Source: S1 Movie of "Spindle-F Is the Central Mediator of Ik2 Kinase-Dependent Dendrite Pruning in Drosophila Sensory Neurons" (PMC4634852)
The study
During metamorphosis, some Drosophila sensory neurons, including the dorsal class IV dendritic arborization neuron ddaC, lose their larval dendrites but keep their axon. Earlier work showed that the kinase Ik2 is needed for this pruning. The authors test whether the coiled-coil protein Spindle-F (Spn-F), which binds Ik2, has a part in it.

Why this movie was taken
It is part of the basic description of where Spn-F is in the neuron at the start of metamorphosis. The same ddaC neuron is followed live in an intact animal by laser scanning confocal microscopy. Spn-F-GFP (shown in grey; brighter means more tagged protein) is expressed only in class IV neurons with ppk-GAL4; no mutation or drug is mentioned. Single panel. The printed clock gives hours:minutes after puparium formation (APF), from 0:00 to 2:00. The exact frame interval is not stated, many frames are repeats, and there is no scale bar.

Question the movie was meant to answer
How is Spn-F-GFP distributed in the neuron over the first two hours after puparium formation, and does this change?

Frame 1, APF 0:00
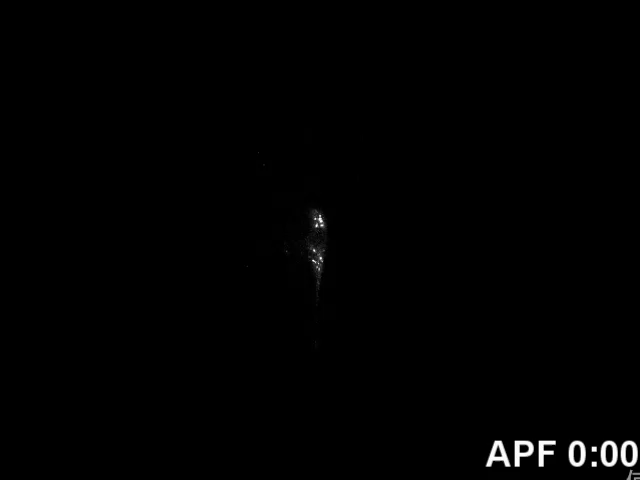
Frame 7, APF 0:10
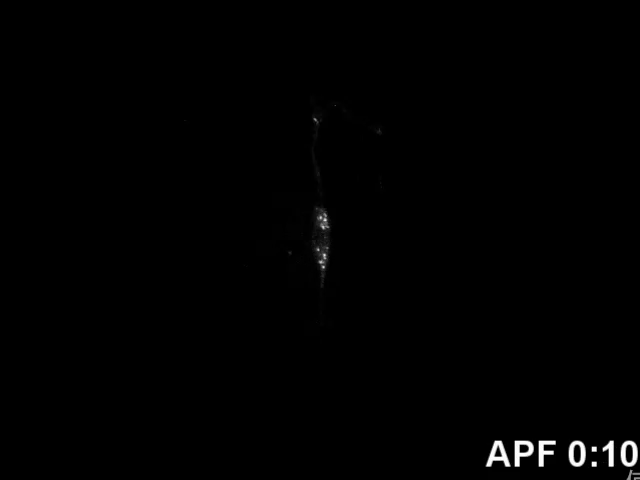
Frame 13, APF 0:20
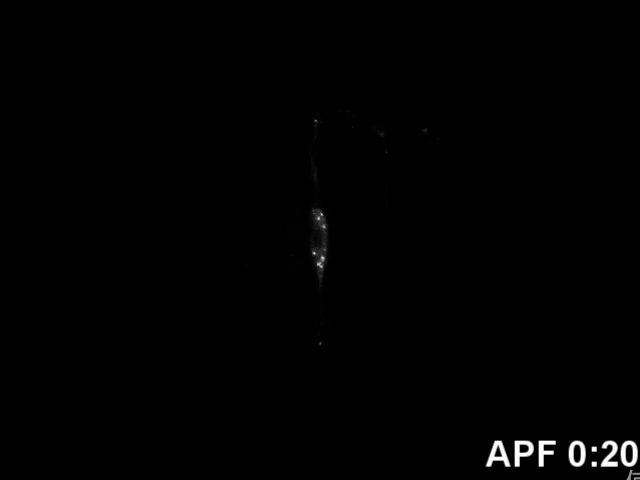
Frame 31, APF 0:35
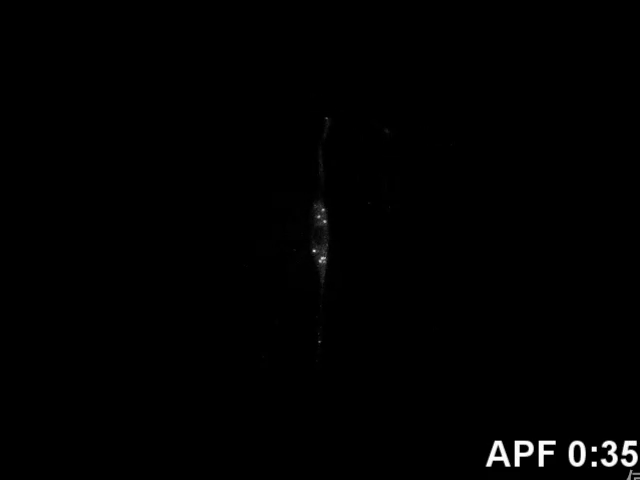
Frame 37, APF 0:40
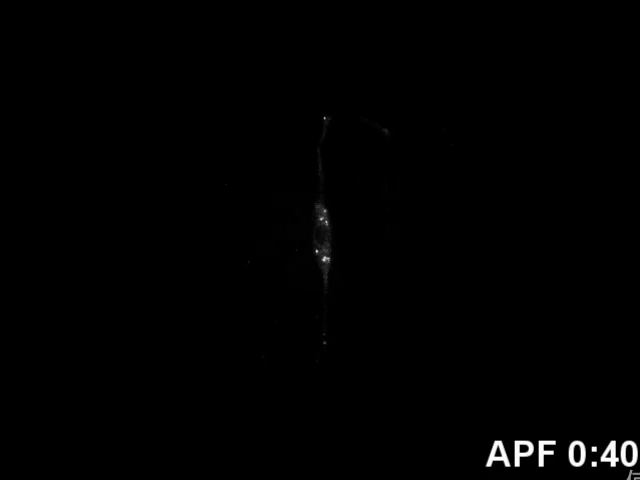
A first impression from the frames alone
Somatic Spn-F clusters are lost selectively and by pole, not all together. Seen: many bright puncta at 0:00 are reduced to three clear ones by 2:00. The second-process pole falls from a stable triangle (last clear at about 1:15) to one distinct punctum. On the other side the lone punctum survives, while the close-set group beside it weakens. My notes measured a large loss of clustered signal with a much smaller loss of haze, so uniform bleaching does not explain it. Inference: clusters at the two poles may differ in anchoring, in composition, or in access to Ik2 or dynein, so dispersal would proceed cluster by cluster. The neighbours with different fates at one pole are the strongest part, because simple tilt should affect close neighbours similarly. A shifting optical plane is not excluded.

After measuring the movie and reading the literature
Protein spots fade unevenly, not clearly by pole
In one fly sensory neuron entering metamorphosis, bright Spindle-F spots fall from 14 to 4 in two hours and some fade faster than others, but a lasting difference between the two ends of the cell body is not shown, and the one clear sudden loss could be a spot leaving the imaged depth.

The claim needs full-depth stacks, a stable second label and several cells. None is available, so cause and mechanism are untested.

When the fly pupates, Spn-F leaves its larval clusters in the ddaC neuron and spreads through the cytoplasm. The first reader proposed that clusters go selectively, by pole, because they are differently anchored.

This is one cell, 23 real images. Detected spots fall from 14 to 4. Spot signal falls to 0.17 at the upper pole and 0.25 at the lower; haze only to 0.61 and 0.80. Uniform bleaching alone is excluded.

The pole claim is not robust. Corrected for haze, the upper pole loses more in 22 of 24 analysis settings if the first 10 minutes are the reference, but in 12 of 24 from 20-40 min and 14 of 24 from 45-75 min. The late difference is 0.00 (-0.10 to 0.08) over frames of this cell. The early part coincides with a change of view: the upper process is absent at 0:00 and present at 0:10.

Single fates do differ. The lone lower spot keeps 0.71 and the neighbouring group 0.25, though the group is overlapping spots whose last member at 2:00 is as bright as the lone one. The upper triangle's left spot is steady for an hour, then gone between 80 and 85 min, the only isolated loss in 98 strong spot-steps. Haze and two other spots hardly change then, which speaks against a gross focus jump. But in the second movie a strong spot is present at 40 min only, so sudden change does not need dispersal, and a 6-7 px move of the left spot would make this a mislink. Growing right-hand branches and a fading lower process suggest slow drift or tilt, inferred.

The second movie shows no permanent step loss. To 65 min its upper end also loses somewhat more, against my reading; later everything fades together and cannot test it.

The paper states the decrease and plots it for this same neuron: 10, 7, 5 and 3 puncta with each size. Identity, position and single rates are left. A later paper repeats the decrease and finds some Rab11 with spots; Jvl-bound Spn-F particles are immobile in S2 cells. Mixed cluster types are thus plausible, untested here.

Verdict: uneven loss is seen in this one cell and largely in print; lasting pole selectivity is not supported; true cluster-by-cluster dispersal is possible, about 0.12-0.15.

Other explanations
1. Pole-specific anchoring or access to Ik2/dynein. Needs a lasting pole difference in several cells. For: upper loss is larger in 22 of 24 settings from 0-10 min, and in S2 to 65 min. Against: 12 of 24 from 20-40 min; late difference 0.00 (-0.10 to 0.08); early drop coincides with change of view. About 0.07; mechanism untested.
2. Cluster-by-cluster dispersal without pole dependence (mixed composition or all-or-none dissolution). For: lone 0.30 against group 0.85/h; 1 isolated step loss in 98 spot-steps. Against: overlap in the group, possible single plane, S2's single-frame spot, one cell. About 0.15.
3. Purely optical or bleaching loss. Against: spot-to-haze ratio falls at both poles; the paper's 5 h cells are dispersed. About 0.05 as sole cause, likely as a contribution.
4. Fusion or mislinking of the left vertex. Fusion: neighbours do not gain about 1000 (apex +160, right -85). Mislinking: if the left vertex moved 6-7 px, the lost spot is the already dimming apex and the step loss is much smaller. Not excluded. About 0.03 as the account of the whole pattern.

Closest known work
Nearest: PMC4634852 (source, opened): same neuron, number and size of spots fall with time; left over are only identity, position and rate of single spots. PMC7046344 (passages opened): Spn-F-mCherry spots in the same ddaC, larva to 4 h APF, decrease in number and size; some Rab11 signals coincide with spots; no individual fates in the passages read. PMC4510591 (passages opened): in S2 cells Spn-F particles move on microtubules while Jvl/Spn-F double-positive ones are immobile; a basis for unlike particles, different cells, no dispersal. PMC13086578 (opening only): kinase KEY1 controls pyrenoid condensates; a distant relation.

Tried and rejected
Lasting pole-selective loss: not robust to reference time or settings. My first statement of 'no pole difference' was too strong: small windows do show one. Saturation. Gross focus jump at 80-85 min. Fusion of the left vertex. Late S2 as a replicate. A check used a wrong crop and is not evidence.

